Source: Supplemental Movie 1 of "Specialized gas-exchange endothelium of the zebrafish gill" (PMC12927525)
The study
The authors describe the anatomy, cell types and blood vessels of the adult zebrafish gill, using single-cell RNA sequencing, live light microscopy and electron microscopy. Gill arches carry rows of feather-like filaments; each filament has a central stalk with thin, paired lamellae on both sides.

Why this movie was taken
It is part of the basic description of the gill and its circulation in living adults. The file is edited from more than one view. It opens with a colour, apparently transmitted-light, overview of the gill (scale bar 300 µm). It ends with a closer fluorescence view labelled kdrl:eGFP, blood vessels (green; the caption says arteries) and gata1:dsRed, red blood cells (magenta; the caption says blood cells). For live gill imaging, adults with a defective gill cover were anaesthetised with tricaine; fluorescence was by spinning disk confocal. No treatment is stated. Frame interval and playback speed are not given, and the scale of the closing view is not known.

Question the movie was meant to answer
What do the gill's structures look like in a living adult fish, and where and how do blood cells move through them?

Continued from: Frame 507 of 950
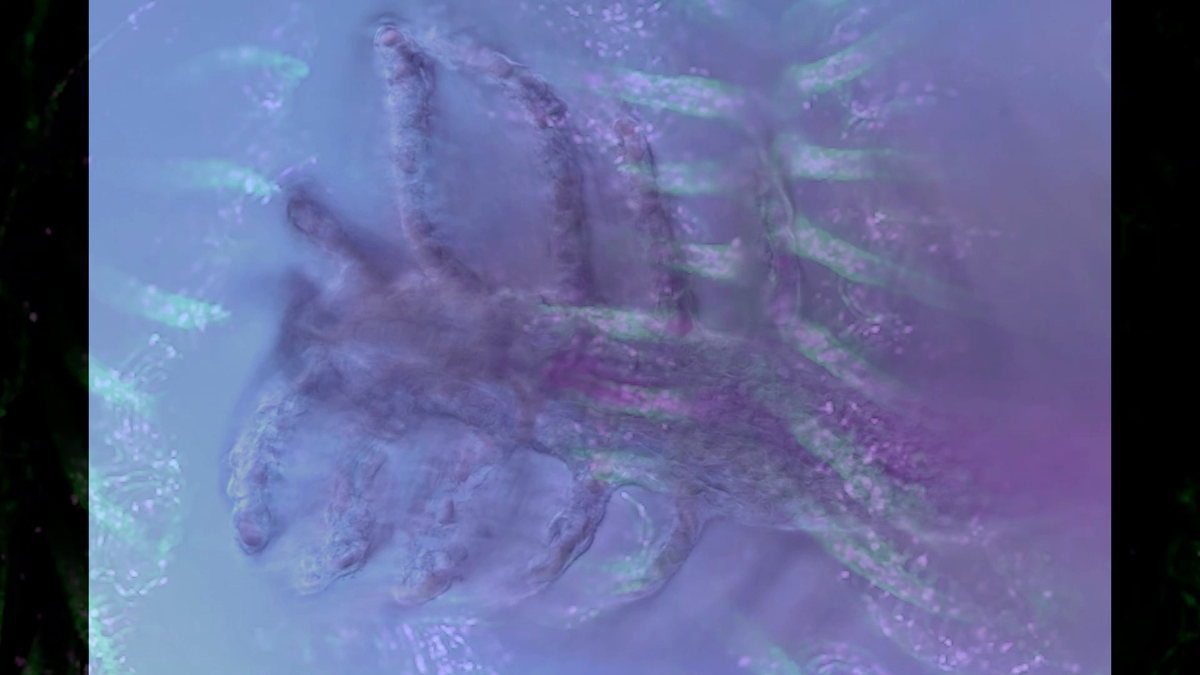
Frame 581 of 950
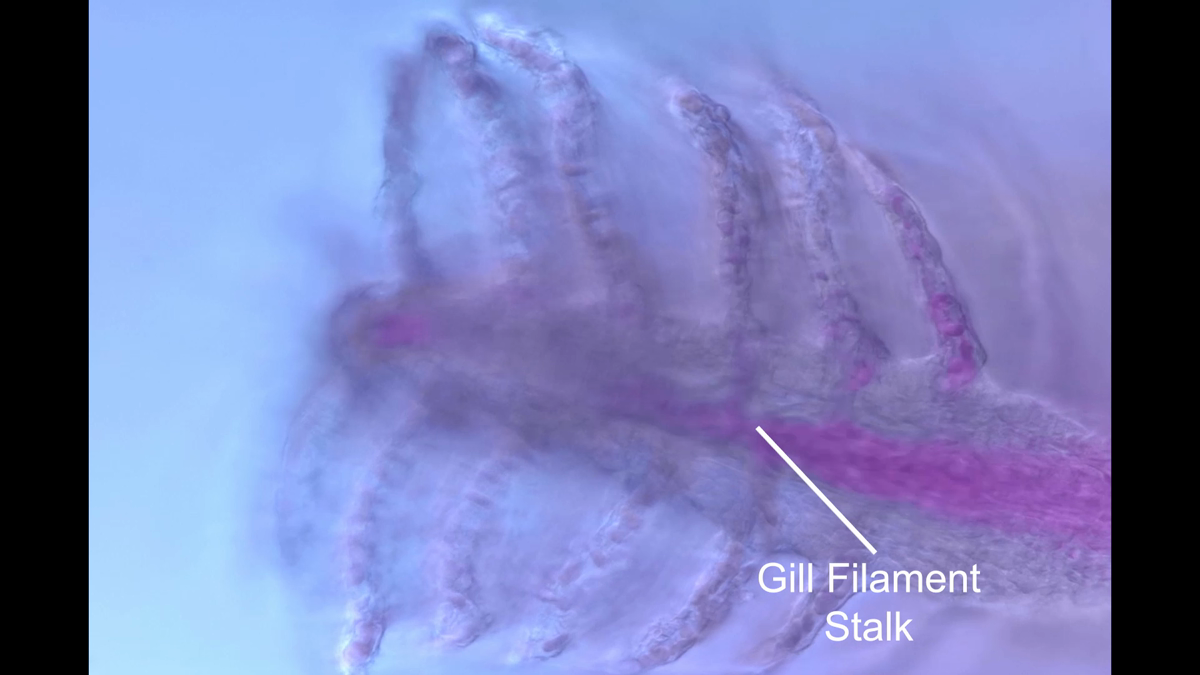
The thick axis is a single filament's stalk, as the authors' label now shows, so its paired projections are lamellae and the blood streak is probably a filament artery. The lamellae are thin plates seen nearly edge-on, with bumpy profiles that fit blood spaces bulging between pillar cells, or red cells inside, under thin epithelium.

The filament does not lie still. About midway through this stretch it jumps toward its tip and to one side within a few frames, then springs back over about ten, carrying stalk and lamellae together. A similar rebound was fading in under the dissolve about 40 frames earlier. A pulse of blood pressure could do this, though two movements alone do not establish a rhythm.

As focus then steps through the filament, successive lamellae sharpen toward the base while those near the tip blur, so none is growing or filling. The plane brings out a broad blood column in the stalk and a small separate blood patch at the free tip, perhaps where a vessel turns or ends. On one side, haemoglobin tint is strongest where several lamellae meet the stalk, supporting blood exchange there between trunk and lamella. Inlet and outlet remain indistinguishable, and refocusing masks any flow.

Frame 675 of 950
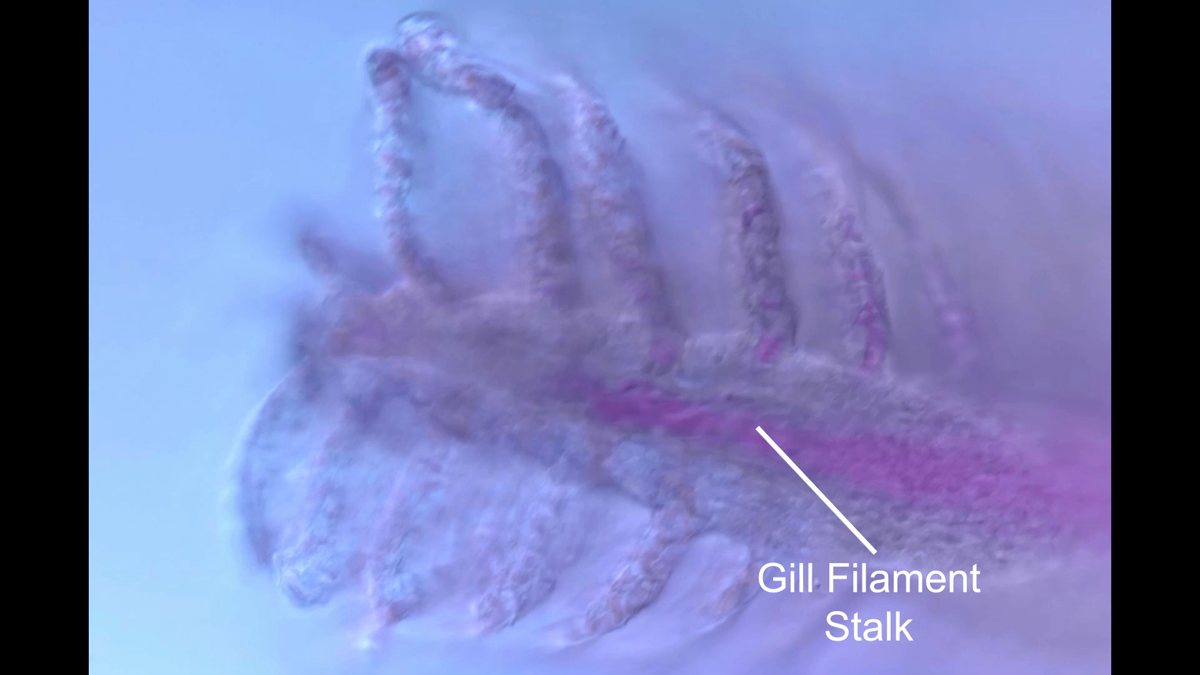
The filament jolts rhythmically while focus steps first toward its base and then back toward the tip. About every 40 frames it jumps tipward and to one side, then relaxes over about ten frames, and another jump is just beginning. Stalk and lamellae move together, each lamella keeping its curve, so this is not active bending. The even spacing and the fast-out, slow-back course suit a heartbeat pressure pulse or a breathing movement better than random twitches.

The lamellae blur and resharpen in order with focus, so none is growing or filling. Those near the tip show knobbly profiles, and one on the opposite side opens toward us as a thin, translucent sheet, directly supporting the plate shape that gives a large surface with little tissue to cross. Haemoglobin tint recurs as small separate patches within several lamellae and where they join the stalk. That fits red cells occupying a divided lamellar space, probably around pillar cells, although neither cell type is resolved.

The tip's blood patch is present only while the base is in focus and has almost gone now that the tip's surface is clearer. It therefore probably lies in a vessel at another depth, not in one that has emptied. Flow direction is still unreadable.

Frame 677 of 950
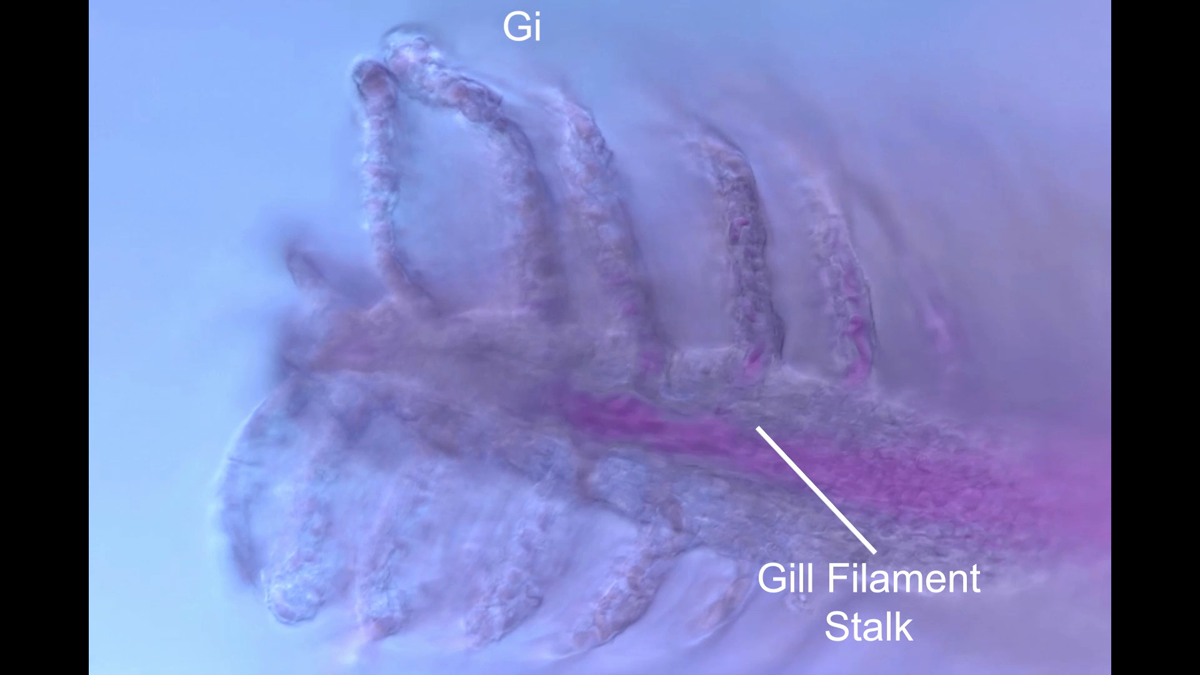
The filament is in the middle of another jolt. It shifts tipward and to one side as one unit, about 40 frames after the previous jolt, in step with the regular spacing seen so far. Lamellae on both sides, the stalk and its blood column all move together, and each lamella keeps its curve and spacing, so this is passive displacement and not active bending. A rhythm this even points to the heartbeat or to breathing; the view does not show which.

The haemoglobin-tinted patches within the lamellae and at their junctions with the stalk travel with the tissue and broadly keep their pattern. They therefore offer no evidence of red-cell flow over this very short interval, though patches are not individual cells. A faint reddish tint remains in the stalk near the tip, in keeping with a blood vessel there lying out of focus.

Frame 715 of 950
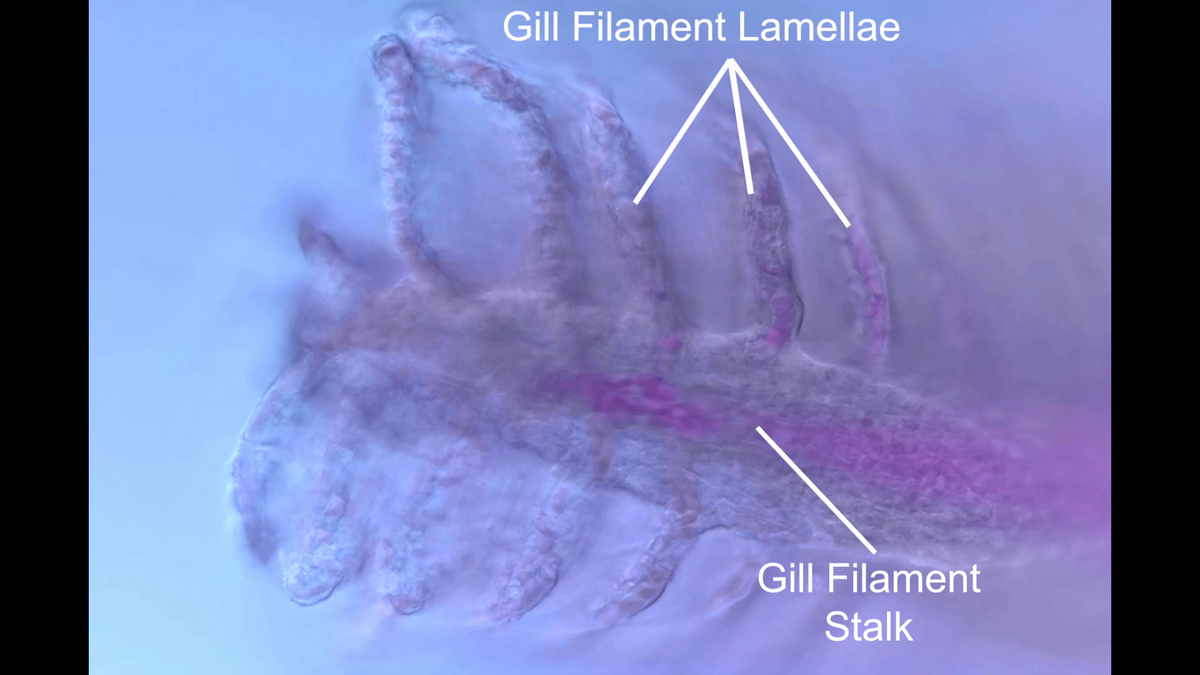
Red cells are probably moving through this filament's trunk vessel. Once the filament settles after its small whole-body shift, the stalk outline and lamellar bases near the tip stay almost fixed, yet the blood column keeps changing shape: its dense stretch nearest the tip breaks up and re-forms, and a paler gap now separates it from the column toward the base. Haemoglobin patches in the labelled lamellae nearer the base also lengthen, shrink and brighten. Uneven trains of red cells passing through would explain both, so the lack of flow evidence in my last note reflected its very short interval. A slight focus change may contribute, and direction remains unreadable.

The authors' label confirms the side plates as lamellae. On the opposite side, lamellar margins are clearer, and faint reddish-brown streaks cross from the stalk toward two of them. These are probably small vessels linking trunk to lamella, but whether they deliver or drain blood is unknown.

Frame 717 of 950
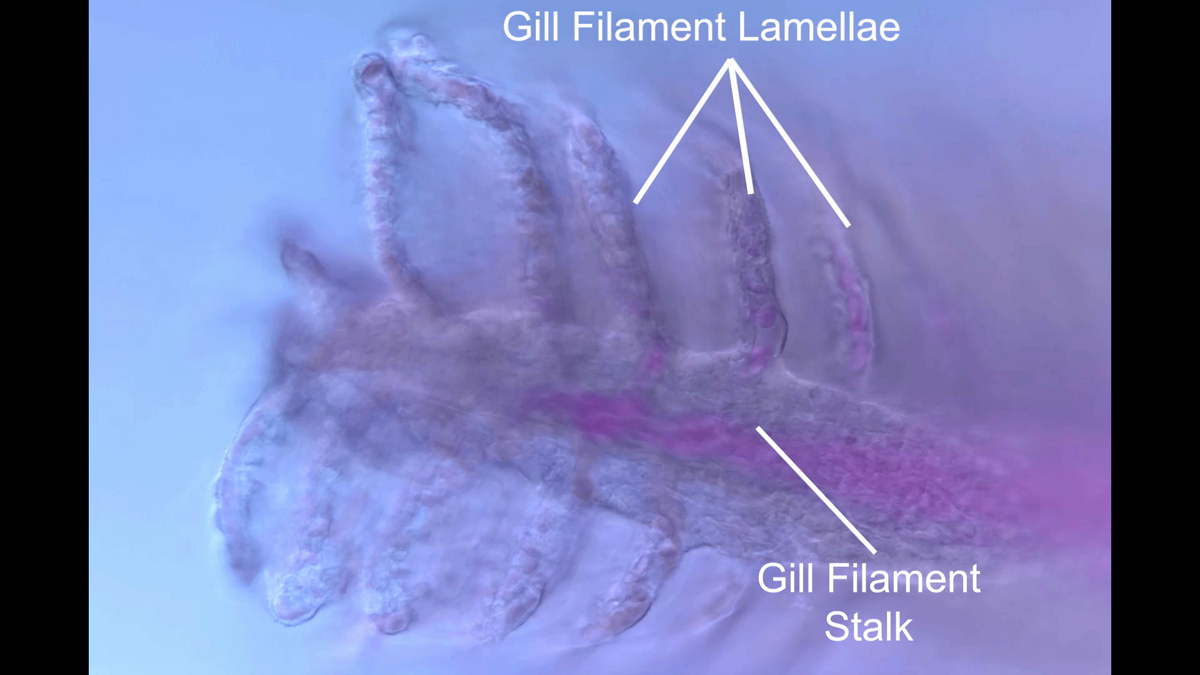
The filament jolts again on the same beat, about 40 frames after the last one. Almost all of the movement toward the tip and to one side happens within a frame or two, and lamellae on both sides, the stalk and the blood column move together. Each lamella keeps its curve and spacing, so this is not active bending. With five jolts now at nearly equal spacing, chance twitches or stage knocks are unlikely. A pulse of blood pressure from the heart would give this quick push followed by elastic recoil; a breathing movement remains possible.

Haemoglobin patches in the labelled lamellae and at their junctions with the stalk largely travel with the tissue and add no evidence of flow. The stalk's blood column also travels, but the pale gap that separated its dense stretch from the basal column is less distinct. Red cells may have moved into it, in keeping with uneven or pulsed flow, though the jolt could have tilted the vessel or altered its focus. Direction remains unreadable.

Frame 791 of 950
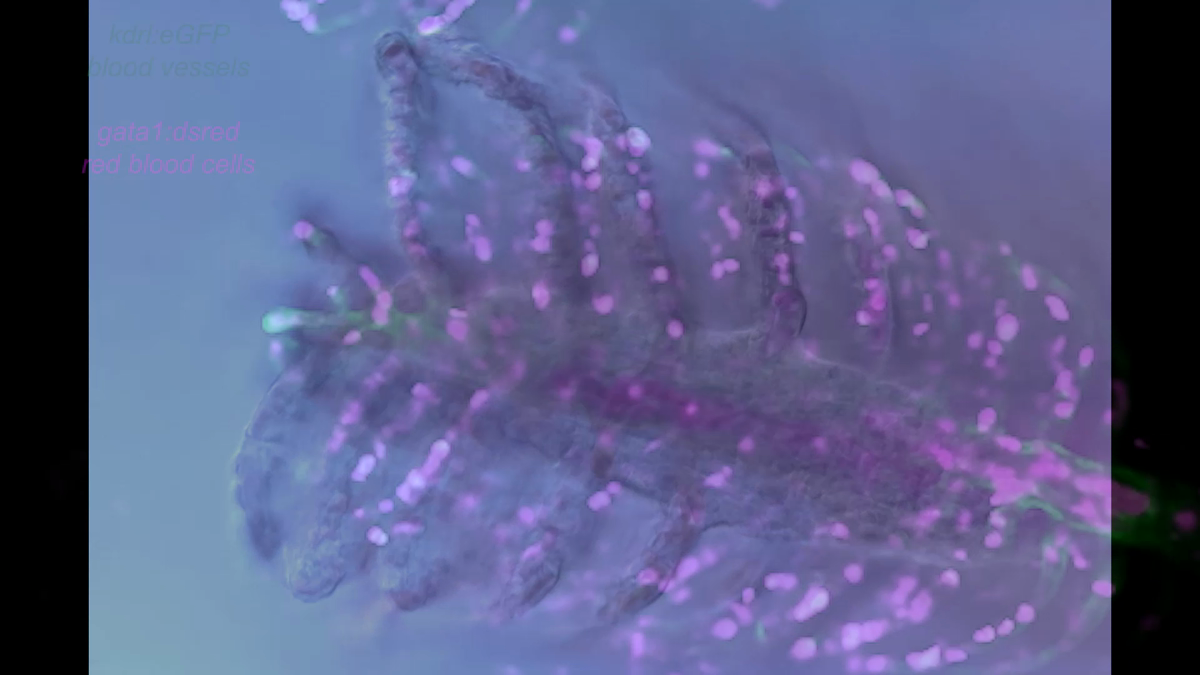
Red cells fill the lamellae individually and in short files, not as a continuous column. As the fluorescent view dissolves in, separate gata1:dsRed cells line up along the lamellar arcs on both sides, while cells pack densely between kdrl:eGFP-lined edges in the basal stalk. This fits the trunk-and-sheet layout: thin lamellar spaces would spread the cells out, bringing each close to the water. kdrl:eGFP also runs along the stalk toward the tip and ends in a bright knob, perhaps a vessel turning or ending there. The two views may show different filaments, so individual lamellae cannot be matched.

Before the dissolve, the unlabelled filament recoiled from its last jolt, stayed almost still, then jolted and recoiled once more, keeping the beat of about 40 frames. The blood pattern differs from beat to beat, so this is a continuing rhythm and not a repeated clip, most likely the heartbeat or breathing. Haemoglobin in the stalk and labelled lamellae kept varying, in keeping with uneven red-cell flow, though its direction remains unreadable.

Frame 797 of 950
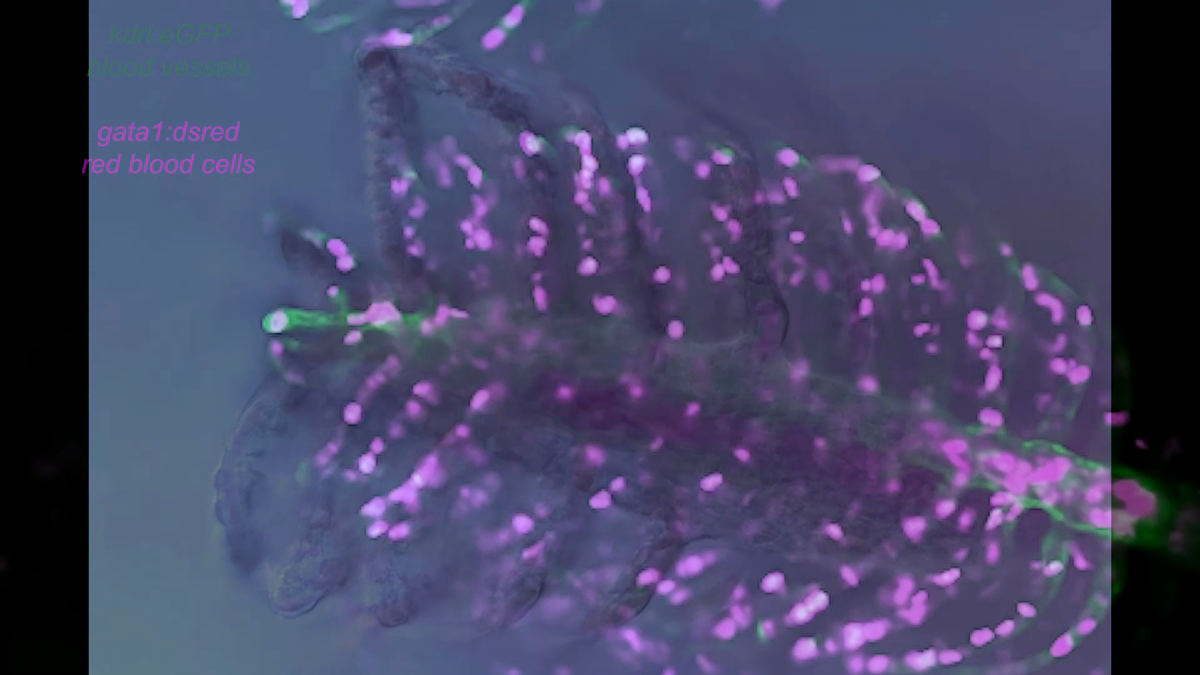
Red cells race through the trunk vessel but creep in the lamellae. In the basal stalk, the gata1:dsRed cells between fixed kdrl:eGFP walls rearrange so completely from frame to frame that none can be matched. In several lamellae on both sides the cells can be matched, and most edge slowly outward, away from the stalk, while a few hardly move. If that holds, this trunk is feeding its lamellae. In fish gills generally, blood divides among many lamellae, so it slows and has more time to load oxygen, which this contrast fits.

At the filament tip, a dsRed cell now sits inside the kdrl:eGFP-lined knob, so red cells reach it; a vessel turning there is likelier than an empty blind end.

The unlabelled filament jolts tipward again, about 40 frames after its previous jolt, while the fluorescent vessels stay put, confirming that the two views are independent recordings.

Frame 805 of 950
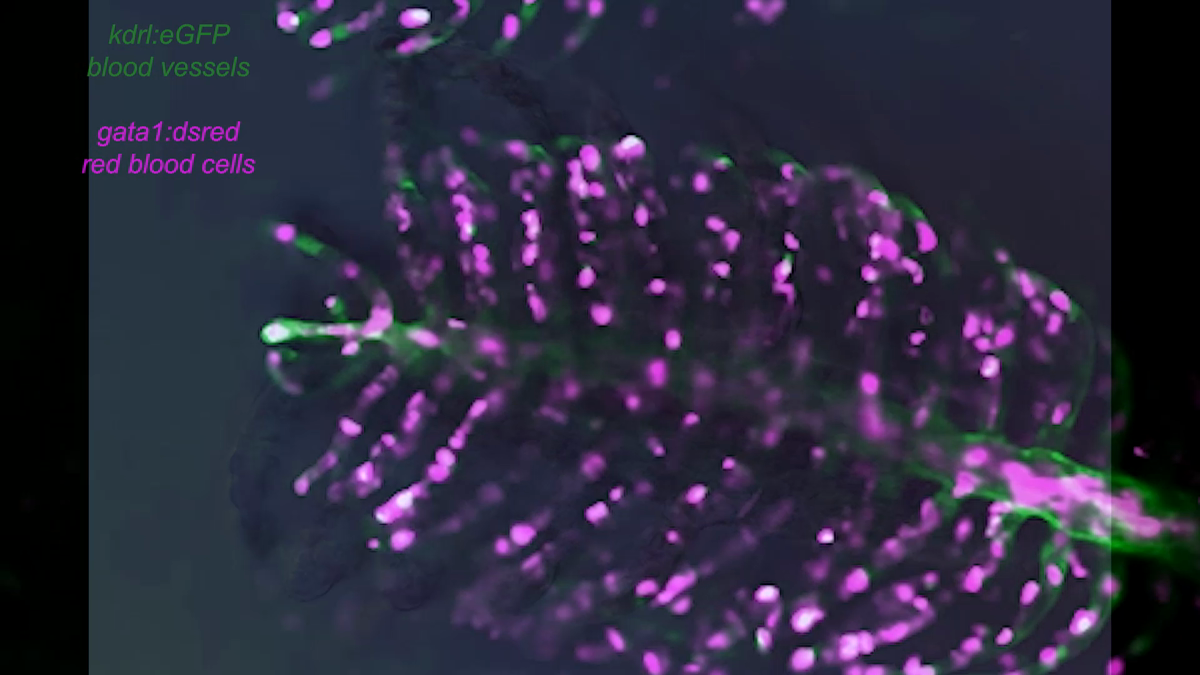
The filament pulses, and red cells surge with it. In the middle of this stretch the whole fluorescent filament jolts to one side and begins to settle back, and the arrangement of gata1:dsRed cells in the lamellae changes far more over that step than before or after. The coupling of movement and flow points to the heartbeat, though a breathing movement that pushes blood is not excluded.

Red cells move between the trunk and its lamellae through open vessel connections. On one side of the basal stalk, a kdrl:eGFP-lined branch arches out of the trunk into a lamella, with cells inside it singly. Just before the jolt, files in most traced lamellae on both sides edge outward from the stalk, so these branches are probably inlets. In the trunk, cells regroup from scattered clumps into a long streak, which fits fast flow smeared during exposure or display.

At the tip, fine kdrl:eGFP branches rim small lamellae on both sides, suggesting that the trunk serves its last lamellae there. The knob jolts with the filament and still holds dsRed signal.

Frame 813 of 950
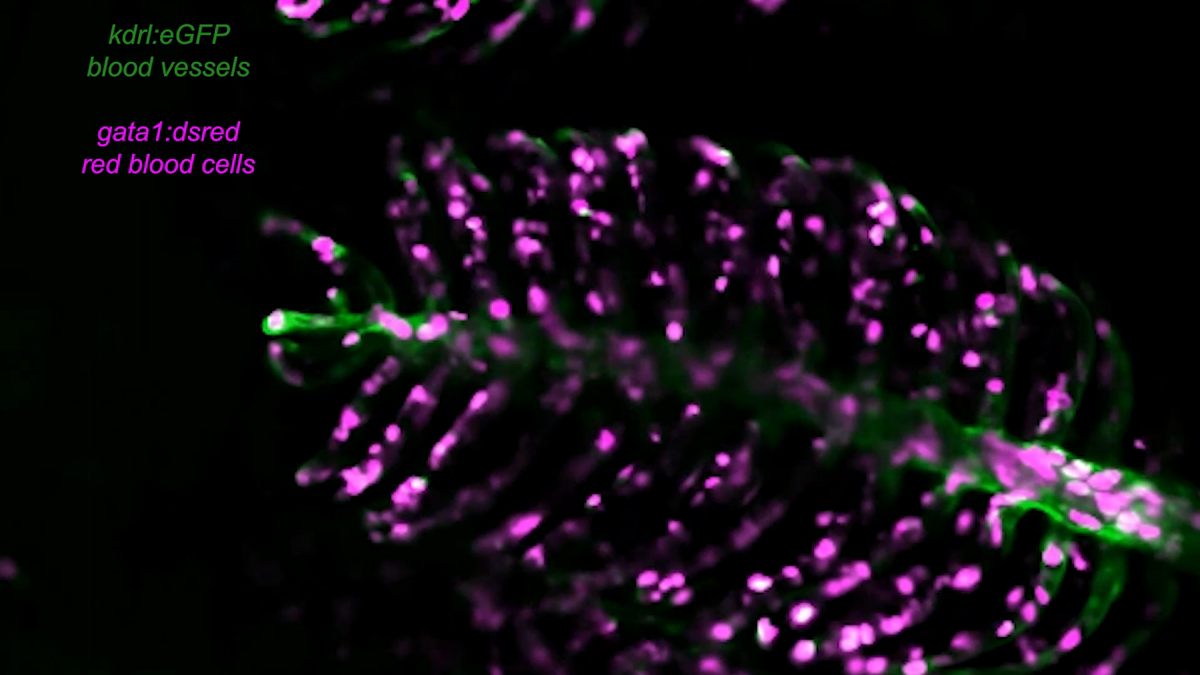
The filament is recoiling from its jolt while red cells continue out into the lamellae. Most lamellar files that can be followed shift outward from the stalk, faster than they did before the jolt, as a pulse of inflow would produce. In the basal stalk, the smeared streak of gata1:dsRed cells gives way to separate ovals lying several abreast between the kdrl:eGFP walls, while the next stretch toward the tip remains smeared. Flow slowing after the pulse probably contributes, but sharper focus or the end of the dissolve could also explain it. The trunk is several red cells wide, a low-resistance conduit compared with the single files beyond it.

By contrast, two cells in and beside the first branches off the stalk keep their places relative to the vessel, allowing for the filament's shift, while the trunk cells rearrange completely. Local pausing or lodging, perhaps at a narrow branch, is thus likely, even though other lamellar files keep moving.

At the tip, the eGFP-lined knob loses its dsRed signal and then regains it, so cells probably pass through, supporting a turn over a blind end.

